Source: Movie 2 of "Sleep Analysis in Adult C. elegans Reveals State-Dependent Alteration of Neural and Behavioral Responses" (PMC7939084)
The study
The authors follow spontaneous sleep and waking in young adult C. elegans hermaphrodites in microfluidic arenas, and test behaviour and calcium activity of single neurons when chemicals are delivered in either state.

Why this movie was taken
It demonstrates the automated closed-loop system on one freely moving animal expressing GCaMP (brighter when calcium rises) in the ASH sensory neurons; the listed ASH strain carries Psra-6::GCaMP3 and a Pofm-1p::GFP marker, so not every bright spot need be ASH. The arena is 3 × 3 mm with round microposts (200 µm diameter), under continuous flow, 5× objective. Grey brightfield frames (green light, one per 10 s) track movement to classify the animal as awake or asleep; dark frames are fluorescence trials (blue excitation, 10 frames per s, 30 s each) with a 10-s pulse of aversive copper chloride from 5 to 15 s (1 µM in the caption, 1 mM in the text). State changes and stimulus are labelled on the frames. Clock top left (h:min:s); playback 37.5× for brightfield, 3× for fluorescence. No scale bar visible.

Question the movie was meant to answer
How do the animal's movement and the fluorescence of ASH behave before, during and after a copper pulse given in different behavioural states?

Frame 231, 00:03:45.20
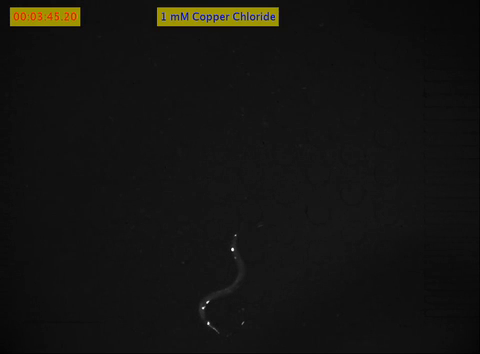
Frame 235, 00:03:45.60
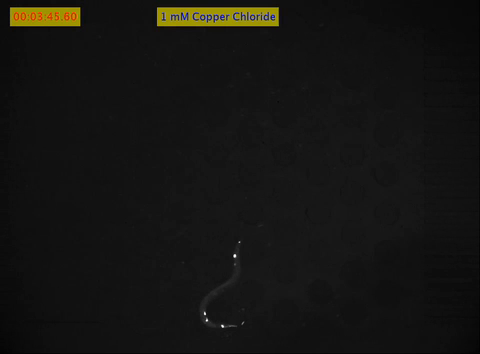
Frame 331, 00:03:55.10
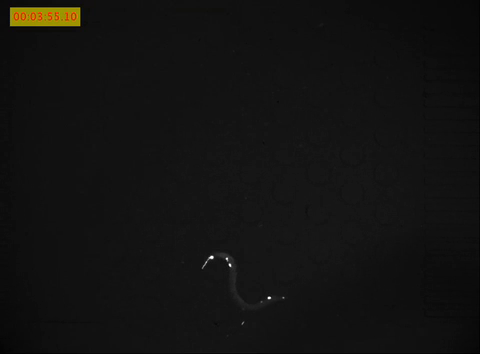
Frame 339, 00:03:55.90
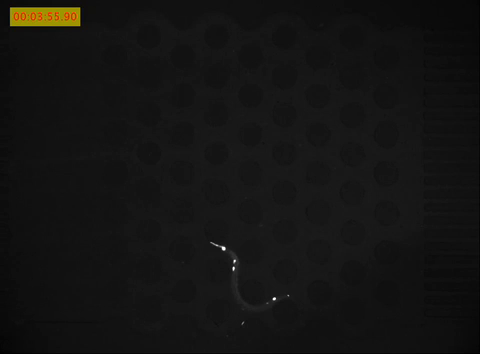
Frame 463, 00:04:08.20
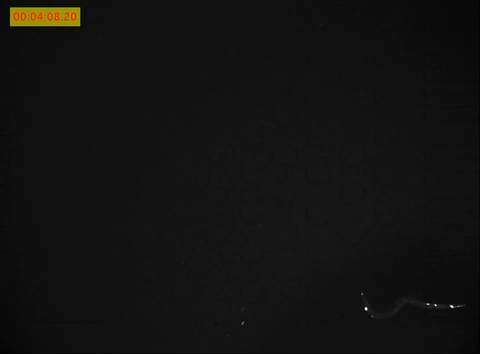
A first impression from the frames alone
Waking locomotion switches direction several times while the ASH signal stays at plateau. In frames: after the long reversal the worm moves head-first by about 0.4 mm from about 3:53.5, with copper on and ASH bright. It reverses again as copper leaves, folds into a near-ring, and runs forward about 0.9 mm, with no resolvable ASH fall until about 4:00. Established: ASH excites AVA-type backward drive. Inference: motor direction is set by a circuit that adapts or alternates downstream of ASH, so ASH calcium gates the probability of backing but does not hold the animal in reverse. Slow or saturated GCaMP3 could hide real dips.

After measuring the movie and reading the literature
Worm changes direction while alarm neuron stays bright
In one copper trial an awake worm backed up, went forward, backed up and went forward again, and neither of the two switches to forward movement was preceded by a lasting fall in its copper-sensing neuron, as expected if later steps set the direction.

The test that would settle the cause, imaging ASH and AVA together with flow-only controls, cannot be run on this movie. It shows one animal in one waking trial.

When a worm tastes copper, its ASH neurons fire and it backs away. The first reader saw the worm change direction while ASH stayed bright and proposed that direction is decided downstream.

The movement is real. I tracked ASH, two mid-anterior marker spots and the tail spot, correcting one identity swap found on recheck. The worm backs from about 6 s, stops in a ring, backs again, moves forward about 0.3 mm from 13.4 to 15.9 s, backs 0.7 mm and pauses. It then goes forward 1.8 mm by 20.3 s. That last run is unusually fast and heads toward the outlet, so flow may have helped; the first forward bout has no such problem.

Neither of the two switches to forward movement follows a sustained ASH fall. In the preceding 1.2 s the dendrite reads 1.75 and 1.67 against a plateau of 1.73, and the partly clipped soma 1.77 and 1.87 against 1.70. Injected falls of half the response lasting one second are detected 93% of the time; small or brief ones often escape. Some data lean the other way: the soma is about 10% lower in the first forward bout than in the reversal after it, and drifts down during the last run, after that switch. The apparent fall at 4:00 is largely a darker corner, since markers dim too.

The second reversal starts about half a second after the dye front that marks copper leaving, and OFF responses to noxious stimuli are published. But the sleep trial shows no clear reversal at its front, and the waking trial has eight backward onsets, three before copper, so coincidence is plausible. I put an OFF reaction at about 30%.

The source paper plots a slow ASH plateau and patchy AVA activity in separate recordings, and equal ASH peaks in sleep and wake. I found no signed direction through a trial. The nearest paper opened shows that escape starts reliably but continues with flexible timing set among interneurons. What remains new is one copper example with ASH brightness and signed movement together.

Verdict: observation confirmed, for one trial. That high ASH calcium need not hold a worm in reverse is supported there, within the stated sensitivity; adaptation or alternation downstream is untested.

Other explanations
1. Hidden ASH falls before forward switches. For: 30% dips lasting 0.4 s are caught only 42% of the time; soma clipped; soma slightly lower in forward bouts. Against: half-size falls of 1 s are caught 93% of the time and none was seen (0 of 2). About 20-25%.
2. The second reversal answers copper removal. For: it starts about 0.5 s after the second fluorescein front (dye in control buffer); OFF responses known. Against: 1 of 2 trials only; at the sleep washout front (15.4 s) there is no clear reversal, and its brief backing starts at 15.0 s, before the front. The waking trial has 8 threshold backward onsets, 3 before any stimulus, so one falling within 0.8 s of a given front by chance is roughly one in four. About 30%.
3. The switch acts through flow or dye, not copper. No flow-only control. About 15%.
4. Flow carries the last run. For: 1.2 mm/s, toward the outlet. Against: head leads and motion is mainly along the body axis. About 30% as a contribution; does not affect the first switch.
5. Posts or self-contact shape bouts. For: rings at 11-12.4 and 17.8-18.8 s. About 30% for those pauses.
6. Blue light drives movement. For: 3 brief backward onsets before copper. About 10-15%.
7. Tracking error. One swap found and corrected; frames by eye show the same bouts. Under 3%.

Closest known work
Nearest: PMC7338056 (Wang 2020; passages opened): escape begins predictably, later sequence and timing flexible, set by coupling and inhibition among interneurons. Same: bout order set downstream. Differs: thermal, touch or optogenetic stimuli, not ASH calcium. Left as new: one copper trial with ASH brightness and signed movement in the same animal.
PMC6034901 (Hori 2018; passages opened): ON and OFF calcium increases in ASH to sorbitol, AIB OFF increase linked to omega turns; cites an ASH off-response to copper sulphate (that paper not opened). Differs: stimulus and assay.
PMC8814005 (passages opened): OFF responses in AIB and AVA.
PMC8570696 (passages opened): RIM stabilises runs and reversals and makes sensory responses variable; spontaneous behaviour.
PMC13187321 (passages opened): ASH imaged in freely moving worms at a glycerol barrier until reversal termination; closest measurement, later bouts not described in passages read.
PMC6478929 (passages opened): repetitive reversals and AVA oscillation in glt-1 mutants.
PMC9293671 (passages opened): same group's protocol; fluorescein in control buffer.

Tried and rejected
Trackers in checks (lost at frame 249) and 9 (no output) were replaced by a check. The identity swap at frame 371 made a check's last-run distances (1.0 and 1.9 mm) and the soma value at 19.1 s wrong; a check replaces them. Uncorrected brightness after 20 s was rejected because markers dim too. An ASH OFF bump at washout was not established: dendrite 1.78 to 1.87 without smoothing, within noise. A locked reversal at each fluid front failed in the sleep trial. Sleep signals after about 18 s were discarded because spots swap. The literature search covers openly licensed papers only.

